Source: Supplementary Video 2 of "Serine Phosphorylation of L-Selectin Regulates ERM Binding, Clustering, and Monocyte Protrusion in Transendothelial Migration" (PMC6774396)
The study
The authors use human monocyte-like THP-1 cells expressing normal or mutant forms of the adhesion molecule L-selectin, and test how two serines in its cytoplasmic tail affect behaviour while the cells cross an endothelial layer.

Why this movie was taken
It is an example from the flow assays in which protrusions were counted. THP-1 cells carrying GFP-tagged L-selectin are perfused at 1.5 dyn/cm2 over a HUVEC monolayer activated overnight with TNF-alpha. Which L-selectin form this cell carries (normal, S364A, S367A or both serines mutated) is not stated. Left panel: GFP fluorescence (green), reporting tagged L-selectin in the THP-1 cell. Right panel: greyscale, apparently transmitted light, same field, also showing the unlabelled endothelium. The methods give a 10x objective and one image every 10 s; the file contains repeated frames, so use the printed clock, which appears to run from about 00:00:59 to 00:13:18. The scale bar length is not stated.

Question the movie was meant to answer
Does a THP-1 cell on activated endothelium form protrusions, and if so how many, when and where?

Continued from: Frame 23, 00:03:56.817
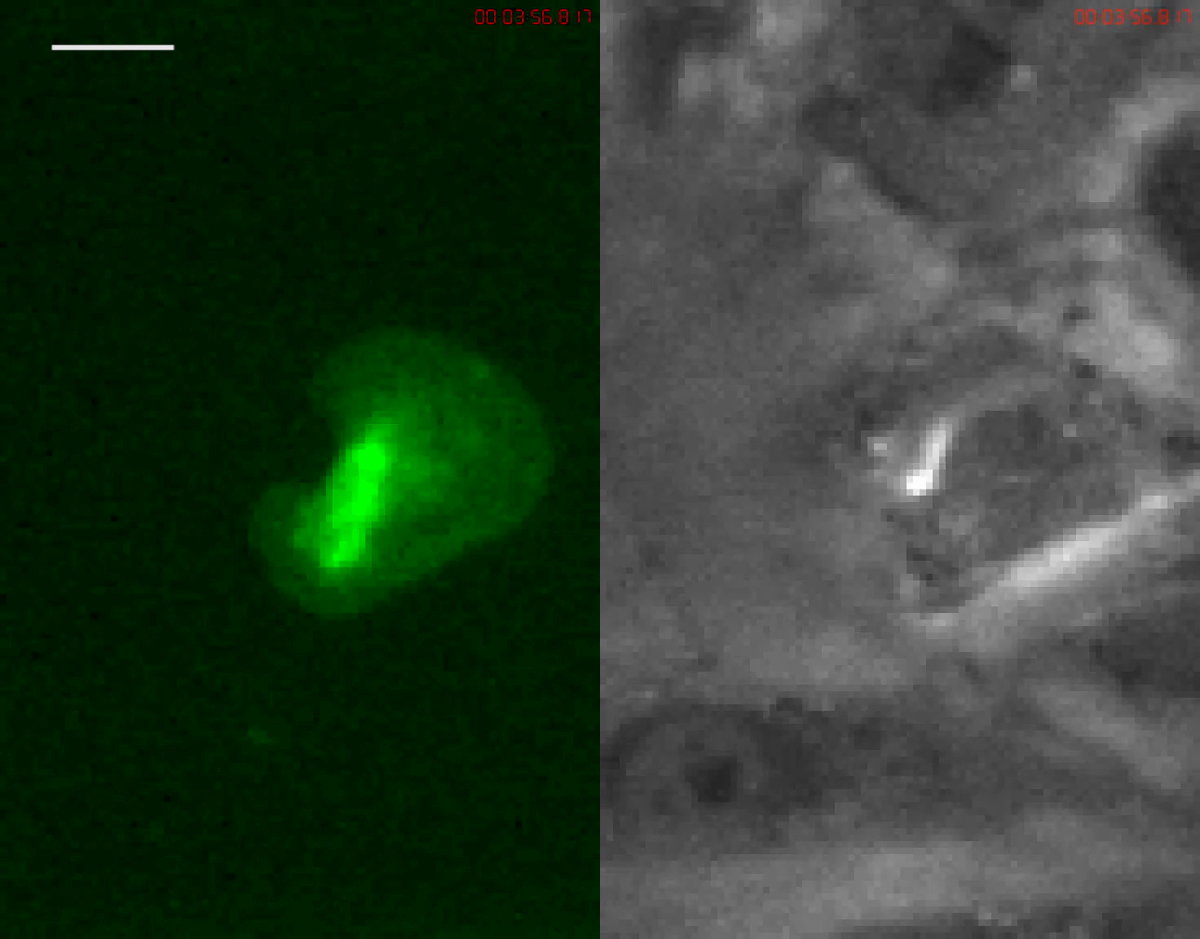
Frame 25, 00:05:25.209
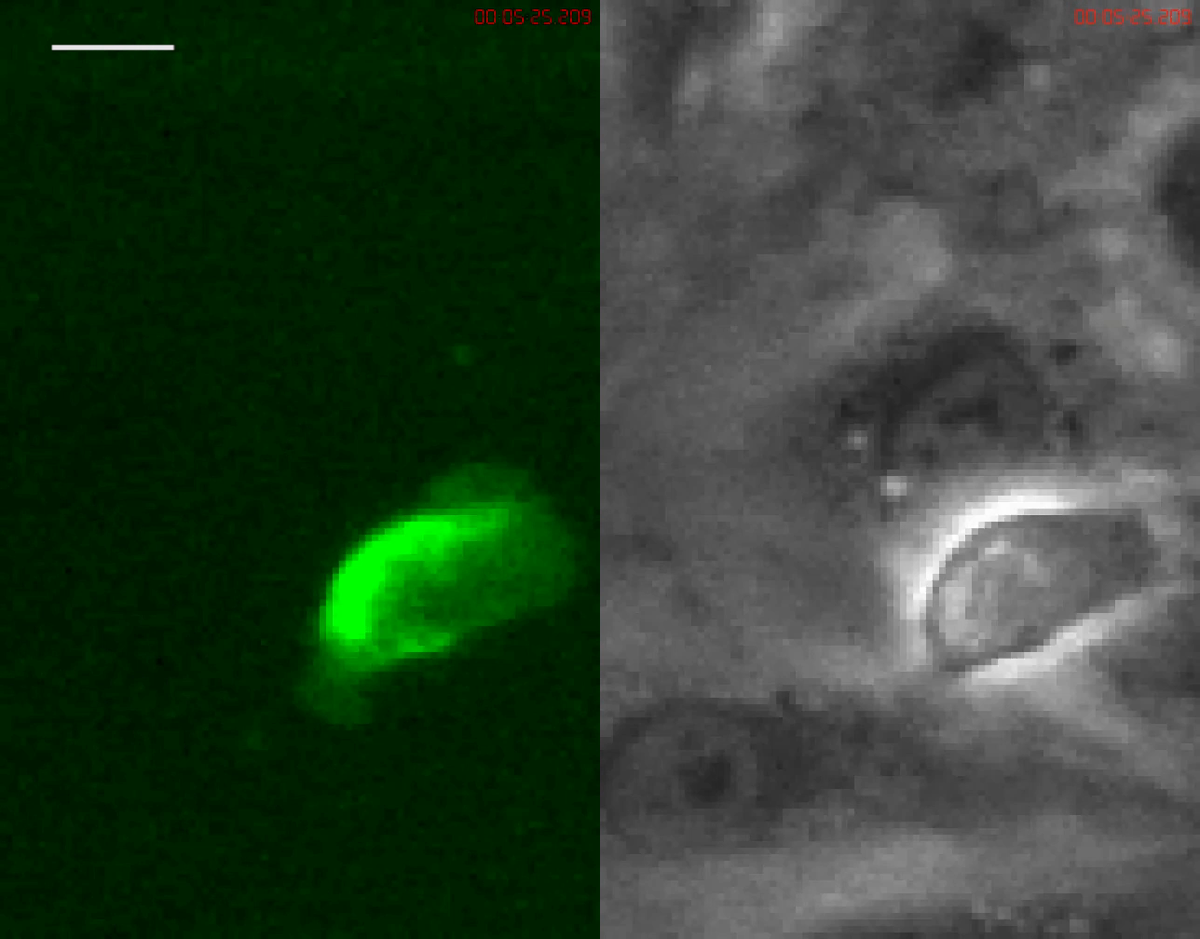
This replay shows the THP-1 cell turning rather than simply retracting. It withdraws about one scale bar from the central endothelial nucleus, gains roughly half a scale bar on the opposite, ridge side, and pulls its thin sheet into a thicker body. The ridge-side margin became toothed while the L-selectin-GFP bar was still in place, so actin-driven probing probably preceded the contraction and shift. The lobe at the bar's lower end also grew and then reached new ground, whereas the dim lobe at the other end lies within the old sheet and may be a remnant. Only the first is a plausible new protrusion.

L-selectin-GFP marks the retreating side, so "trailing side" fits this turn. The rest of the outlined body is dimmer, suggesting real rear enrichment, although uneven height could contribute.

The bar moved away with the cell, so if it marked a slit, the cell must have left that slit; a surface fold is at least as likely. The central HUVEC's perinuclear zone is still dark once uncovered, which confirms that much of the darkness under the sheet was endothelial.

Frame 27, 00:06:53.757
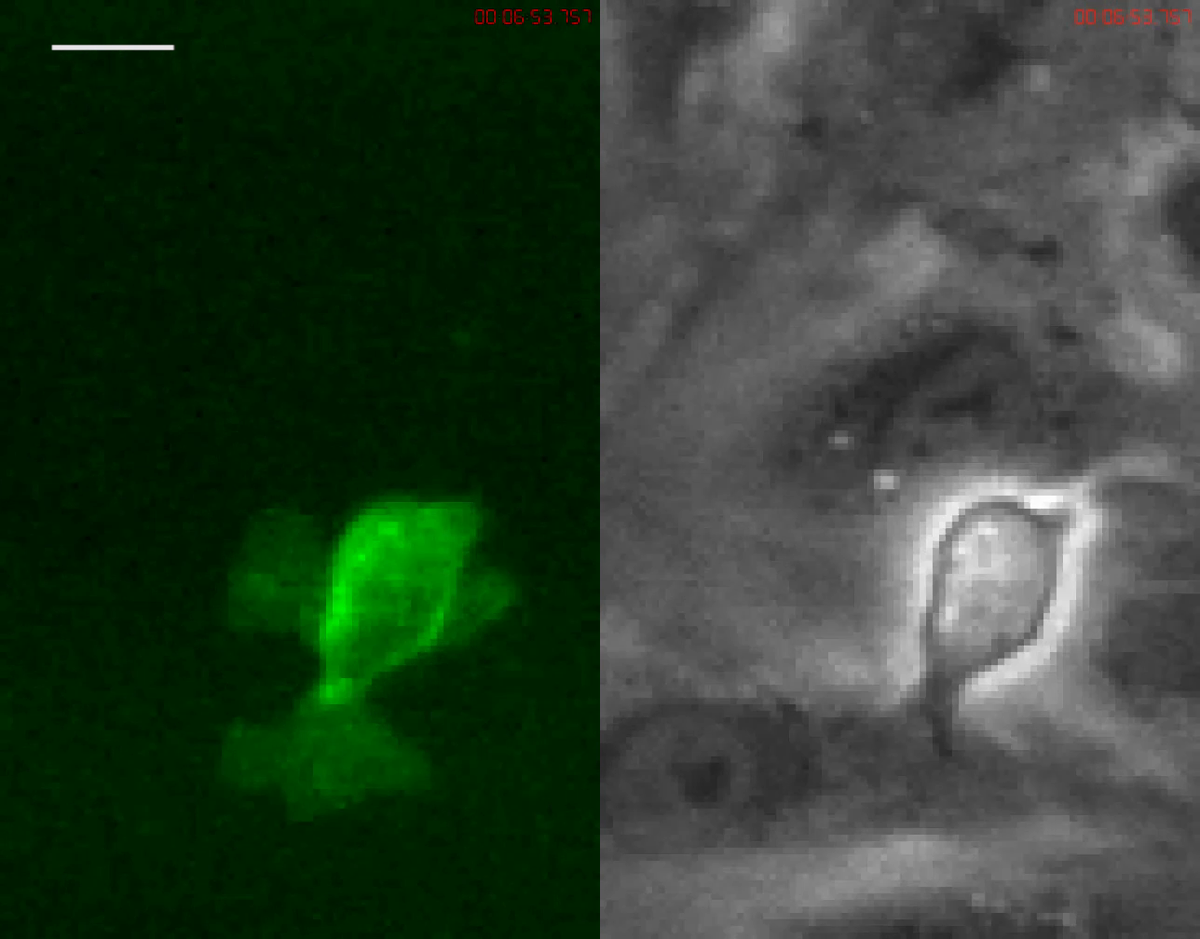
This replay shows the THP-1 cell withdrawing one front before building others, so contraction and protrusion came largely in sequence. The ridge-side sheet collapsed and the body rounded within 30 s; most fan growth and both flank lobes followed over the next minute. The fan continues an earlier protrusion, whereas the flank lobes are new, one of them reoccupying ground just vacated.

The L-selectin-GFP crescent survived the rounding and faded only as the lobes spread, while the whole-cell signal stayed nearly constant. Folded membrane may have unfolded to supply them, or L-selectin may have spread within the membrane; bleaching or degradation can have played only a small part.

The neck barely moved while the body pivoted around it. It lies near the edge of the neighbouring HUVEC's dark perinuclear zone, and a phase-dark stalk runs from it into the fan. A junctional gap is plausible, but no junction is labelled and a surface anchor would also fit.

The blunt-end lobe edged outward before withdrawing, so I was too ready to call it a remnant.

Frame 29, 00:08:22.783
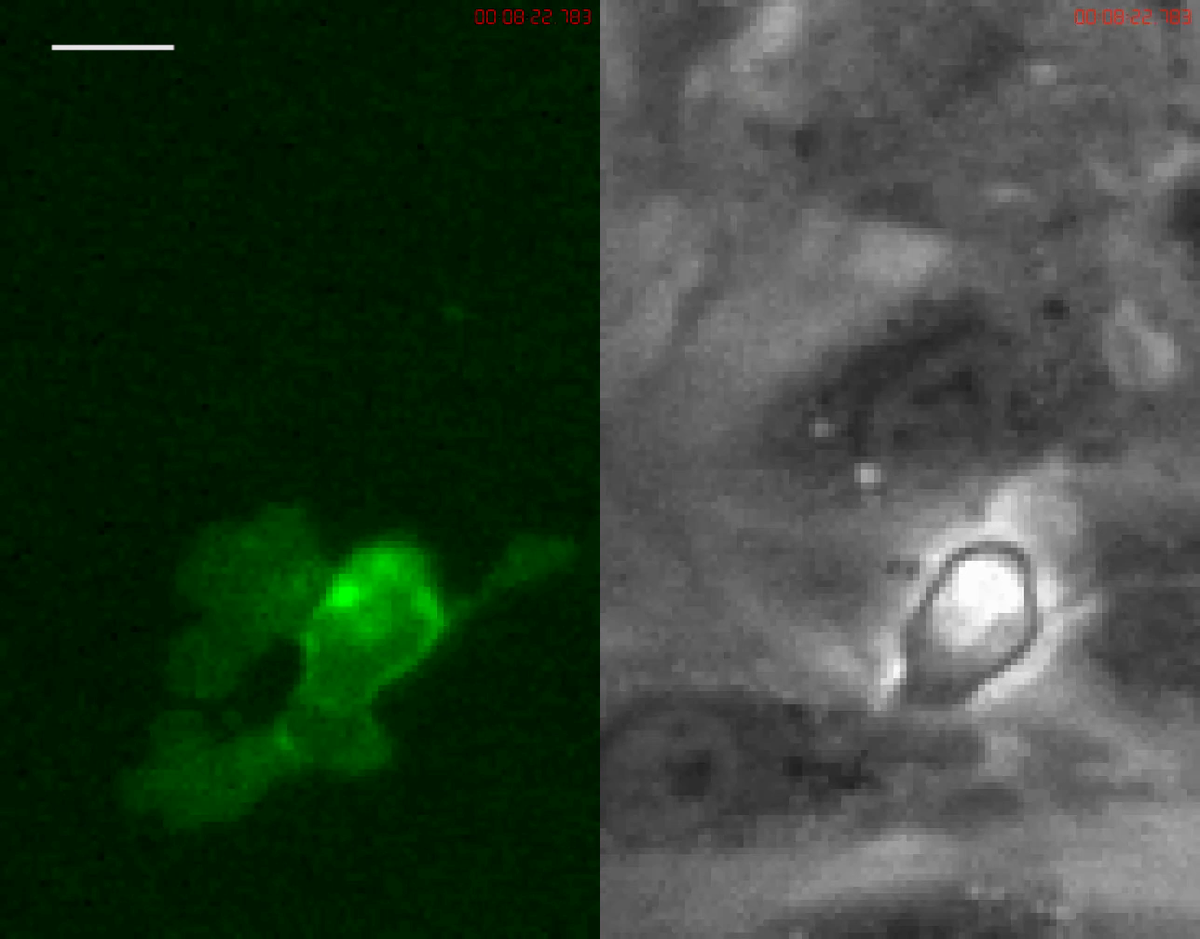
The replay shows the THP-1 cell reworking existing protrusions rather than starting new ones, so the count stays the same. The fan split into lobes within about 30 s, then lost its middle lobe while one side branch lengthened toward the neighbouring endothelial nucleus, as expected if actin growth persisted in only part of the edge. The flank lobe enlarged throughout.

The opposite protrusion drew out into a stalk tip-first: its tip kept advancing while the body's flank hardly receded, so the stalk formed by extension rather than by being pulled from an anchored tip.

The bright L-selectin-GFP spot at the neck travelled with the branch, by about half a scale bar relative to nearby endothelial landmarks. It therefore probably marks a mobile cluster or fold, not a fixed gap. New phase-dark streaks overlap the branch and could mark membrane beneath the HUVECs, but their perinuclear location keeps an endothelial origin possible. A GFP-free bright patch left beyond the withdrawn blunt pole is probably endothelium.

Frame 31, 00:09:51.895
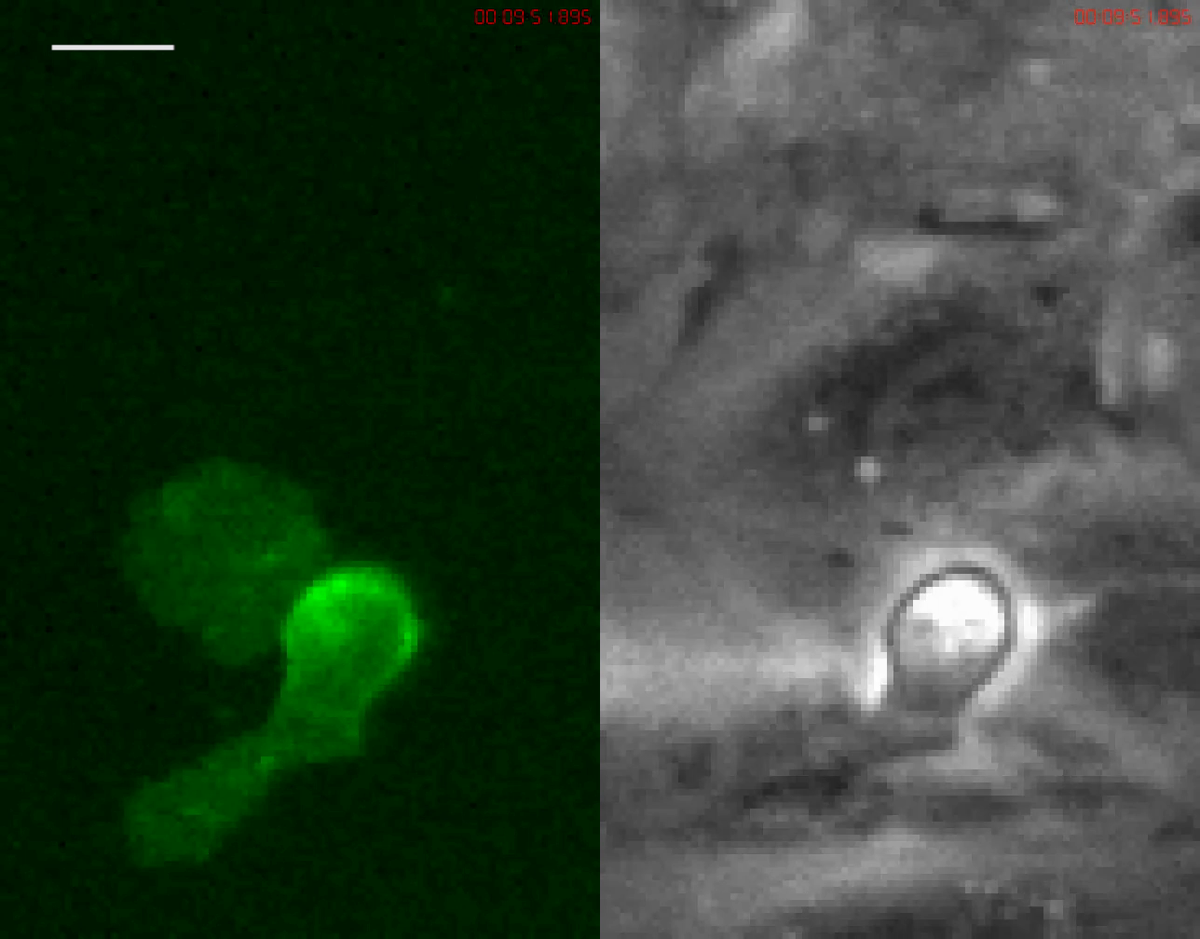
This replay adds no new protrusion. It shows the THP-1 cell shifting its commitment toward the flank sheet while its other protrusions lose ground. The opposite stalk retracts tip-first within about 30 s. Over the same time the flank sheet fills the notch between its two lobes, then advances nearly half a scale bar outward while withdrawing its inner edge. It is therefore moving as well as growing, probably with new actin at the outer rim. The longer arm lengthens, forks and draws back, so it has stalled before the sheet makes its main advance.

The body shifts slightly toward the sheet and rounds up, mostly after the stalk retracts, and L-selectin-GFP spreads from a patch into a cap at its blunt pole. That sideways shift argues against simple feeding through a fixed gap.

A straight, GFP-free bright band lies between sheet and arm and runs well beyond the cell, absent 30 s before in its place and gone 30 s later. It is probably an unattached cell blurred while the flow carried it past, and its glow partly masks the neighbouring endothelial nucleus. It should not be read as HUVEC edges remodelling.

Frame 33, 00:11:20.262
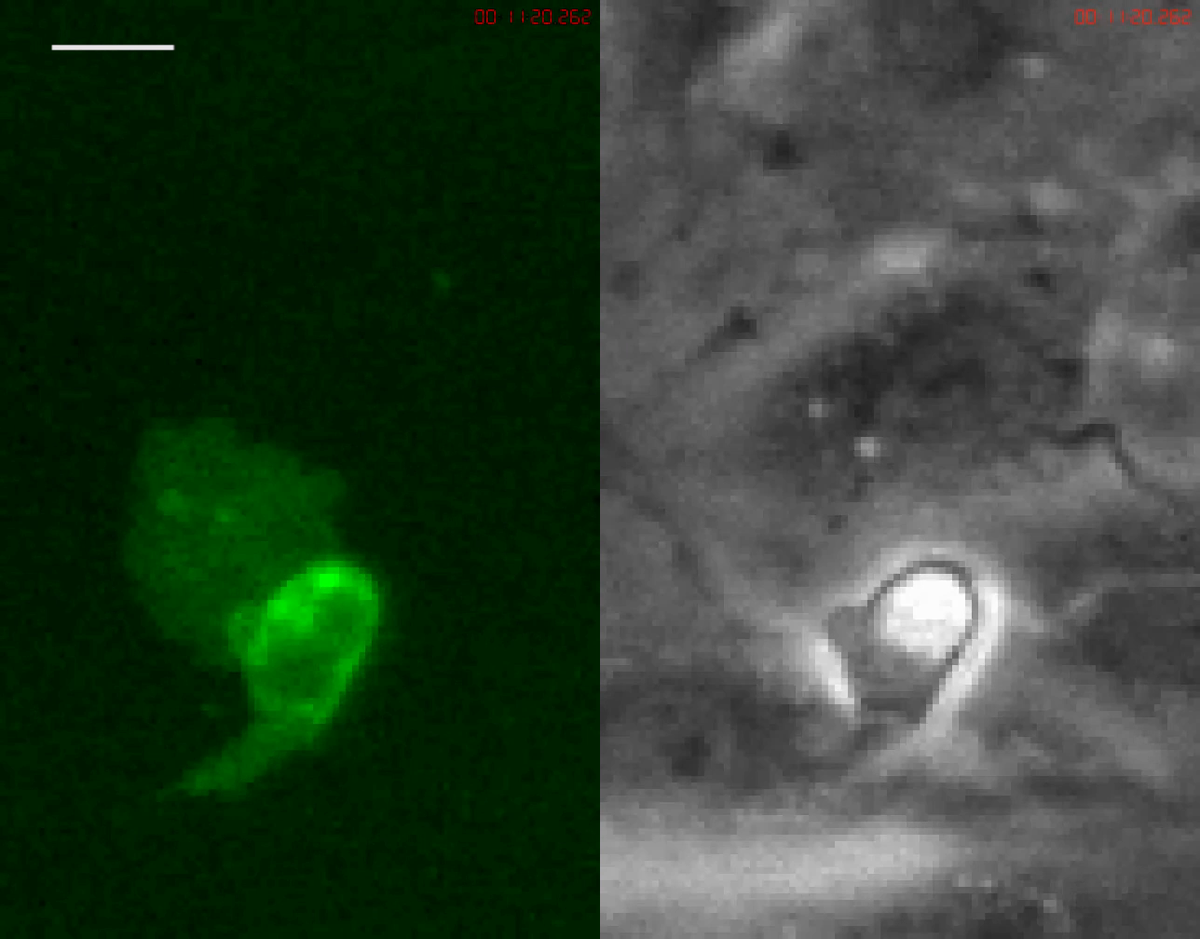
This replay adds no clear new protrusion. The THP-1 cell disassembles its arm in steps: the arm thins and its tip hooks within 30 s while hardly shortening, then it retracts by about half a scale bar to a tapered tail. Loss of actin support probably came before adhesion release and contraction. The flank sheet extends about a third of a scale bar toward the central endothelial nucleus, but the granules there move roughly half as far the same way, so part of its advance may be movement of the HUVEC.

The body follows by about a third of a scale bar and its tapered end shifts too, so a fixed gap there is unlikely. The late bulge carries L-selectin-GFP, brighter than the sheet.

The neighbouring endothelial nucleus regains definition as soon as the bright band disappears, so it had been masked by the passing cell's glow and had not itself changed. A GFP-free winding line beside the central nucleus is probably an endothelial edge.

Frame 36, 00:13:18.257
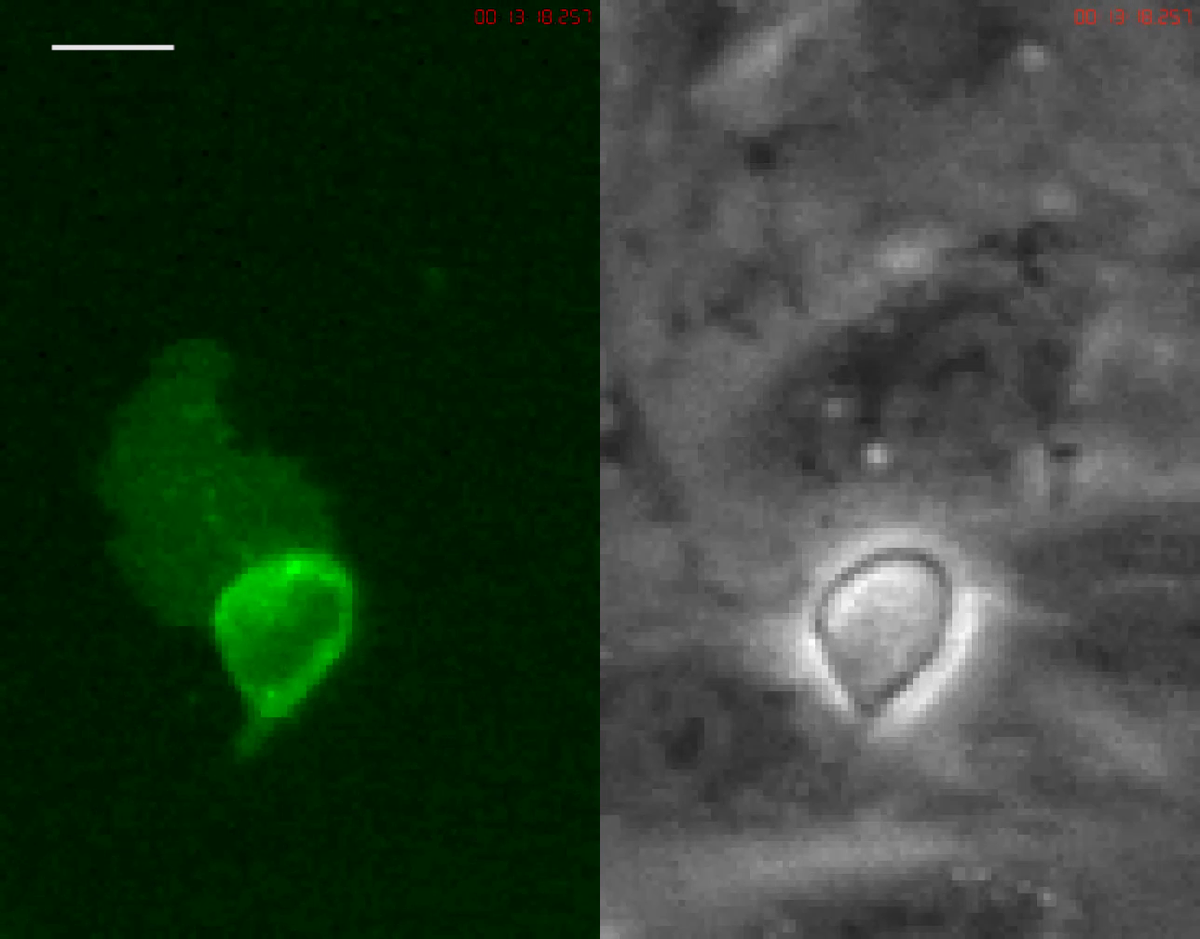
This replay adds no new protrusion: the tongue is an extension of the existing flank sheet. The THP-1 cell first tidies up its body, then pushes forward. Within 30 s the bulge merges into the body and the arm thins while the sheet's tip barely advances. Most of the remaining arm withdraws by 12:48. The tip moves forward about a quarter of a scale bar in that minute, then a third in the last 30 s, when the stub is static. Withdrawal may have freed membrane or actin for the front, though timing alone cannot show this.

The endothelial granules shift slightly the opposite way, so this advance belongs to the THP-1 cell rather than to the HUVEC carrying it.

L-selectin-GFP rims a dim centre within the outlined body, so the bulk, probably including the nucleus, remains there. The tapered end slides with the body rather than holding it in place. The winding endothelial line vanished within 30 s, more like a transient ruffle or focus effect than a stable edge.

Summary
TNF-alpha-activated HUVECs are known to capture monocytes through adhesion molecules and chemokines. Integrin adhesion, actin growth and myosin contraction then probably let the monocyte anchor, probe and pull itself forward. L-selectin's tail connects it to actin, but this cell's variant is unstated.

The endothelium was empty at 00:59. By 02:28 a THP-1 cell had arrested and polarised, with one large and one short protrusion. It advanced through a waist at 02:58 and became a thin sheet by 03:57, which resembled diapedesis. By 05:25 it had turned and regathered into a thicker body, with L-selectin-GFP in a crescent on the retreating side. At 06:54 a fan and two flank lobes spread together. The opposite stalk was gone by 09:52, the arm had shrunk to a tail by 11:20, and the remaining flank sheet led at 13:18. The body stayed thick, so the cell had not visibly completed crossing. The clock then restarted; later frames were replays. The HUVECs also shifted relative to one another, so they were not a fixed substrate. Straight bright bands seen for one image at a time were probably other cells passing in the flow.

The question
The movie answers this partly. It clearly shows that this THP-1 cell forms protrusions. I count about five: two by 02:28 (one large beside the central endothelial nucleus, one short on the flank), the fan that began as a lobe by 05:25, and two flank lobes by 06:54. Three coexisted at 06:54 and 08:23, two at 09:52, and one dominant front plus a short tail remained at 13:18. The total depends on whether branches and the ridge-side front at 05:25 count separately. The study's companion clips are captioned as showing two and multiple protrusions, and the "two" cell also makes extra short-lived lobes. The authors may therefore score only sustained protrusions, and this cell could be their single-protrusion example, but that is a guess. Depth is unresolved, so I cannot say which protrusions crossed the endothelium. One cell of unstated variant cannot show what S364 or S367 does.

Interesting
First, L-selectin-GFP formed a crescent on the retreating side at 05:25, then became more even as lobes spread by 06:54. The brightest region lost about 40% of its signal, but whole-cell signal fell only a few per cent and was the same at 13:18 as at 04:26. The signal was therefore mainly redistributed, by unfolding of membrane or movement of L-selectin. In T cells, triggering shedding lowers whole-cell L-selectin-GFP by about 30% [PMC12355078], and no such loss is seen here. If the tag is on the tail, though, a shed outer domain could go unseen until the remaining stump is degraded. Ratio imaging against a neutral membrane marker would separate folding from movement, and a second label on the outer domain would test for shedding.

Second, the thin sheet at 03:57 became a thick, haloed body by 05:25. This could be aborted diapedesis, a brief stay below the endothelium followed by reverse transmigration, which is scored elsewhere by just such a return from phase-dark to phase-bright [PMC13403075], or flattening on the surface. The shape reversal is clear; the depth is not. Fast confocal imaging with labelled VE-cadherin and monocyte nuclei would decide.

Third, protrusions seemed to compete: the stalk and arm withdrew while the flank sheet grew, and its fastest final advance followed most of the arm's withdrawal. Limited actin, membrane or tension could link them. I am fairly sure of the order, but causation is a guess. Local Rac photoactivation or focal actin inhibition in one protrusion would test it.

